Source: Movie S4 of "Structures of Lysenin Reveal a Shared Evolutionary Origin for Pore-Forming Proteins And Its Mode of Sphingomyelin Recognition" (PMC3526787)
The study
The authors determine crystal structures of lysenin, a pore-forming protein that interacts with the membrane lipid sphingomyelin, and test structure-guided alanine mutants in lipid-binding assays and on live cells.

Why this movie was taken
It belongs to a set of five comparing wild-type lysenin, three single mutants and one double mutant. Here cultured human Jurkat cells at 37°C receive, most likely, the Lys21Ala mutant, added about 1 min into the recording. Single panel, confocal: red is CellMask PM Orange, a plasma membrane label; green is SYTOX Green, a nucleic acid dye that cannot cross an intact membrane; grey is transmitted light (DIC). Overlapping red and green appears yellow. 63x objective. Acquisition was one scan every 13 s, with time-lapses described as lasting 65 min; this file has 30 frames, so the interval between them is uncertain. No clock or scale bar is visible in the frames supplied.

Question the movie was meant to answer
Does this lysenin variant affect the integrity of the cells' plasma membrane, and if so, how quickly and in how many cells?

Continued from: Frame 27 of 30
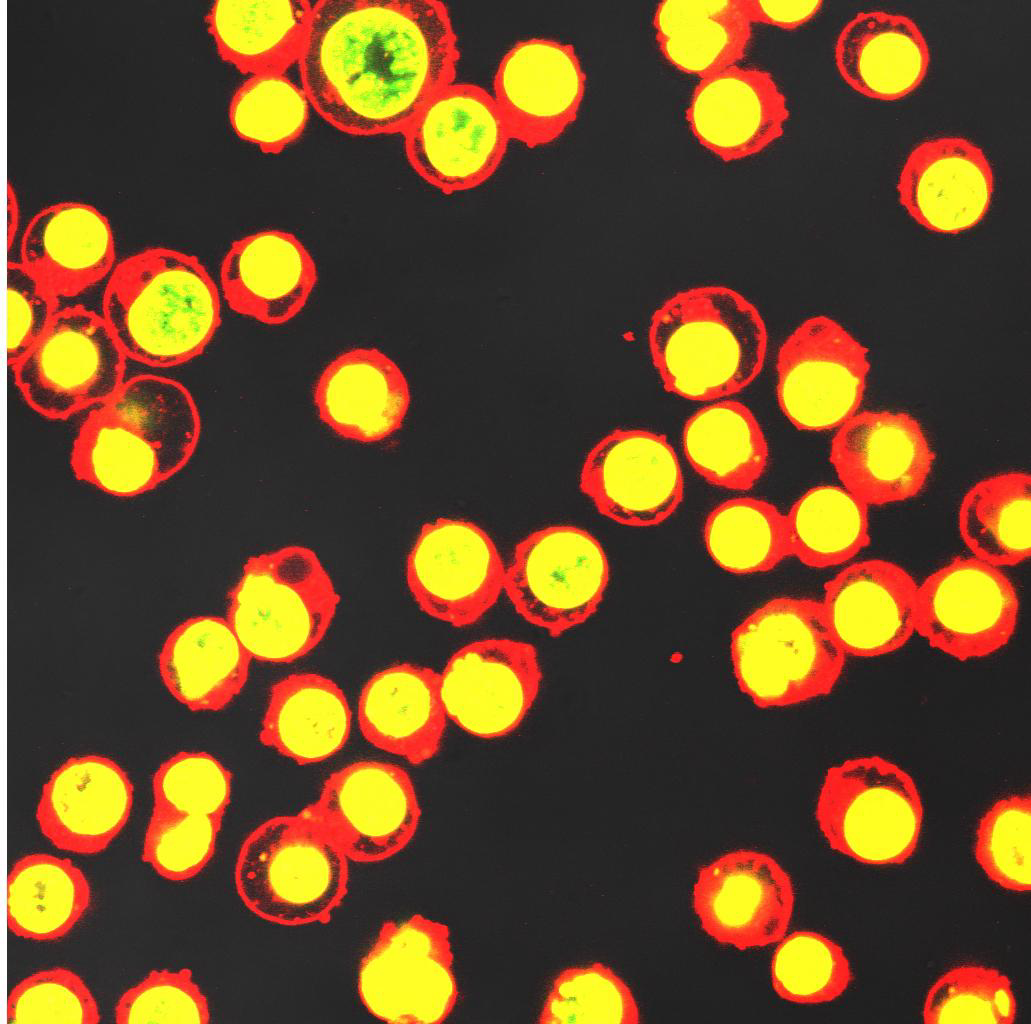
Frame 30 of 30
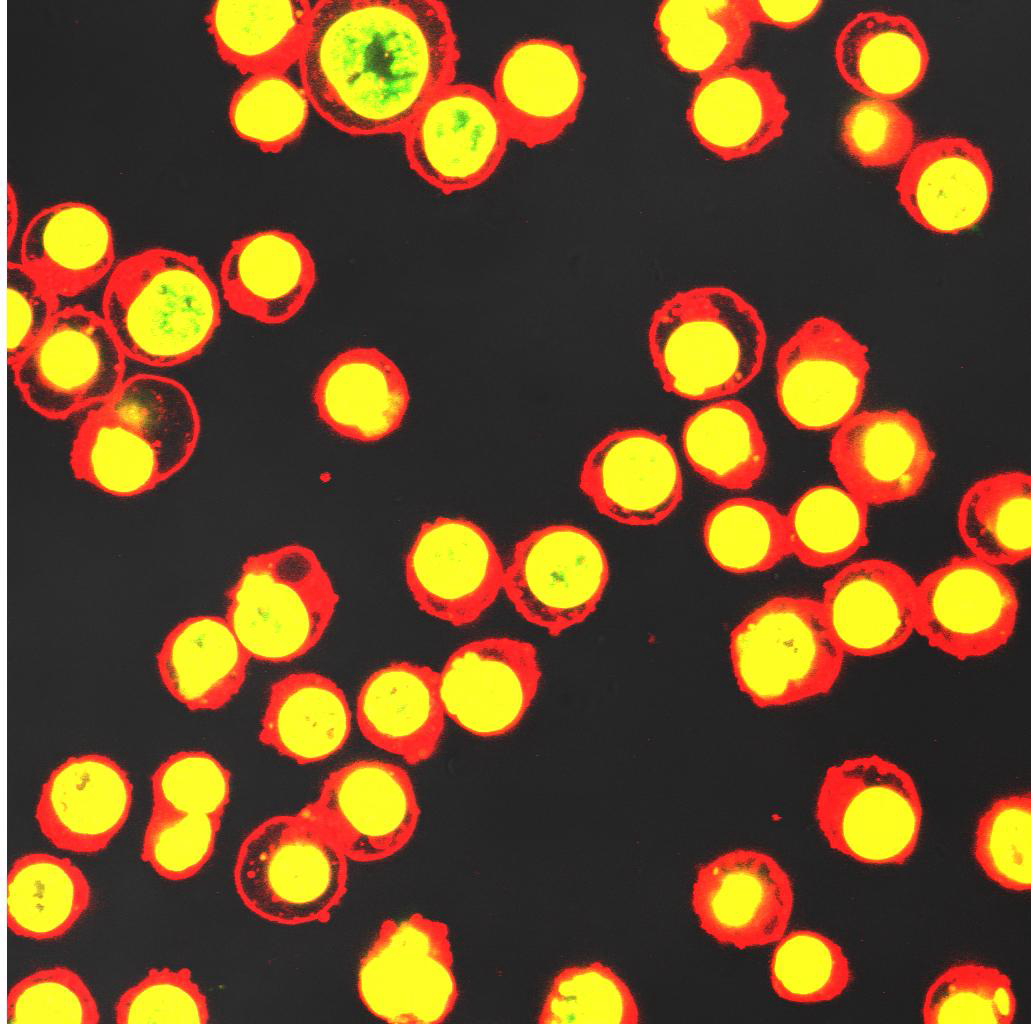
The permeabilised population has reached its endpoint: cell bodies, knobs and joined pairs persist, and even the unsaturated large nuclei barely change, so dye loading has nearly stopped. A small cell appears between two breached cells near the top right at frame 29, blurred and already SYTOX-positive. Its nucleus sharpens by frame 30, so it probably settled into the focal plane after being breached elsewhere. In the merged pair of the left cluster, the hazy SYTOX patch beside the in-focus nucleus is slightly brighter and more compact. It lies where the pair's second nucleus slipped out of focus at frame 6, so that nucleus is probably still there, edging back toward the focal plane.

For this variant, probably Lys21Ala, the answer is membrane failure in every cell whose nucleus could be followed, mostly by frame 7 and completely by frame 15. That is roughly 1.3 and 3 min into the recording if every frame is one 13 s scan, or 13 and 31 min if 30 frames span 65 min. The substitution therefore does not abolish damage. In the companion movie that by file order shows wild-type lysenin, almost every cell is stained by frame 4 or 5, so this variant is probably slower, provided the frame intervals match.

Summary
Lysenin binds sphingomyelin in the outer plasma membrane; in other work, the wild-type protein assembles into β-barrel pores. This variant, probably Lys21Ala, damages Jurkat cells in stages. Times are given in frames, because the interval is either one 13 s scan (whole movie about 6.5 min) or about 2.2 min (65 min).

In frames 1 and 2, the cells exclude SYTOX and hold CellMask at their surface and in probable endosomes. From frame 3 they swell, becoming about a quarter wider by frame 5, and lose fine projections, probably as ions and water enter. Two neighbouring pairs merge by frame 4. Many nuclei then show faint SYTOX; three cells have lost the barrier at frame 4, about ten at frame 5, nearly thirty of about forty-eight at frame 7, and every cell whose nucleus is in view by frame 15. Failure is cell by cell: sudden in many, gradual in some late cells. In several, probable chromatin bursts from the nucleus at the breach. CellMask spreads inside, probably onto internal membranes. From frame 15 to 30, dye equilibrates in nuclei while the cell bodies remain standing.

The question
Yes: plasma membrane integrity fails. Frames 1 and 2 show intact cells, frames 4 to 7 the main onset and spread, and frames 8 to 15 the remaining failures. Every cell with a nucleus in view becomes strongly SYTOX-positive; cells that later drift in are already stained.

The movie answers clearly whether membranes fail and in how many cells, but only partly how quickly. Cells shift position between frames 2 and 3, probably when toxin was added. The legend's comparison at 65 s, which is five 13 s scans, and a dividing cell in a companion movie whose chromosome sets barely move over about 20 frames both favour the short interval without proving it, since the division may have been arrested. Companion movies, identified by file order, help with cause: most cells given the double mutant remain unstained through 39 frames, so imaging and dyes alone do not explain the death here. Stained area reaches half its final value by frame 4 with wild type but only between frames 6 and 7 here, so this variant is probably weaker or slower while still lethal to all. The movie cannot show that the lesions are ordered pores, and the variant's identity is inferred.

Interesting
1. Two neighbouring pairs lose the membrane between them from frame 3 to 4, before strong SYTOX entry, and one rounds into a single body by frame 6. A pair in the companion movie that is probably Glu128Ala does the same. Either swelling, toxin-laden membranes fuse, or recently divided sisters reopen a remaining bridge. Confidence is high that they merge, low for how. Z-stacks, differently labelled cells and filming from the preceding division would test this.

2. Swelling and faint nuclear SYTOX precede strong staining, at different times in each cell, and two unusually large cells are among the last to fill. Small lesions may come before larger breaches, with timing set by toxin load, repair or cell size. Confidence is high for the staggered timing, low for the cause. Labelled lysenin, calcium imaging, graded-size dyes and osmotic protectants could separate these.

3. In at least six cells, a SYTOX-positive mass appears at one side of the nucleus at the breach, between frames 4 and 7, and persists. The nuclei looked single beforehand, so this is probably chromatin herniating through a ruptured envelope, perhaps driven by nuclear swelling or loss of cytoskeletal support. Confidence is moderate. Labelled histone and lamin, imaged in three dimensions, would test it.

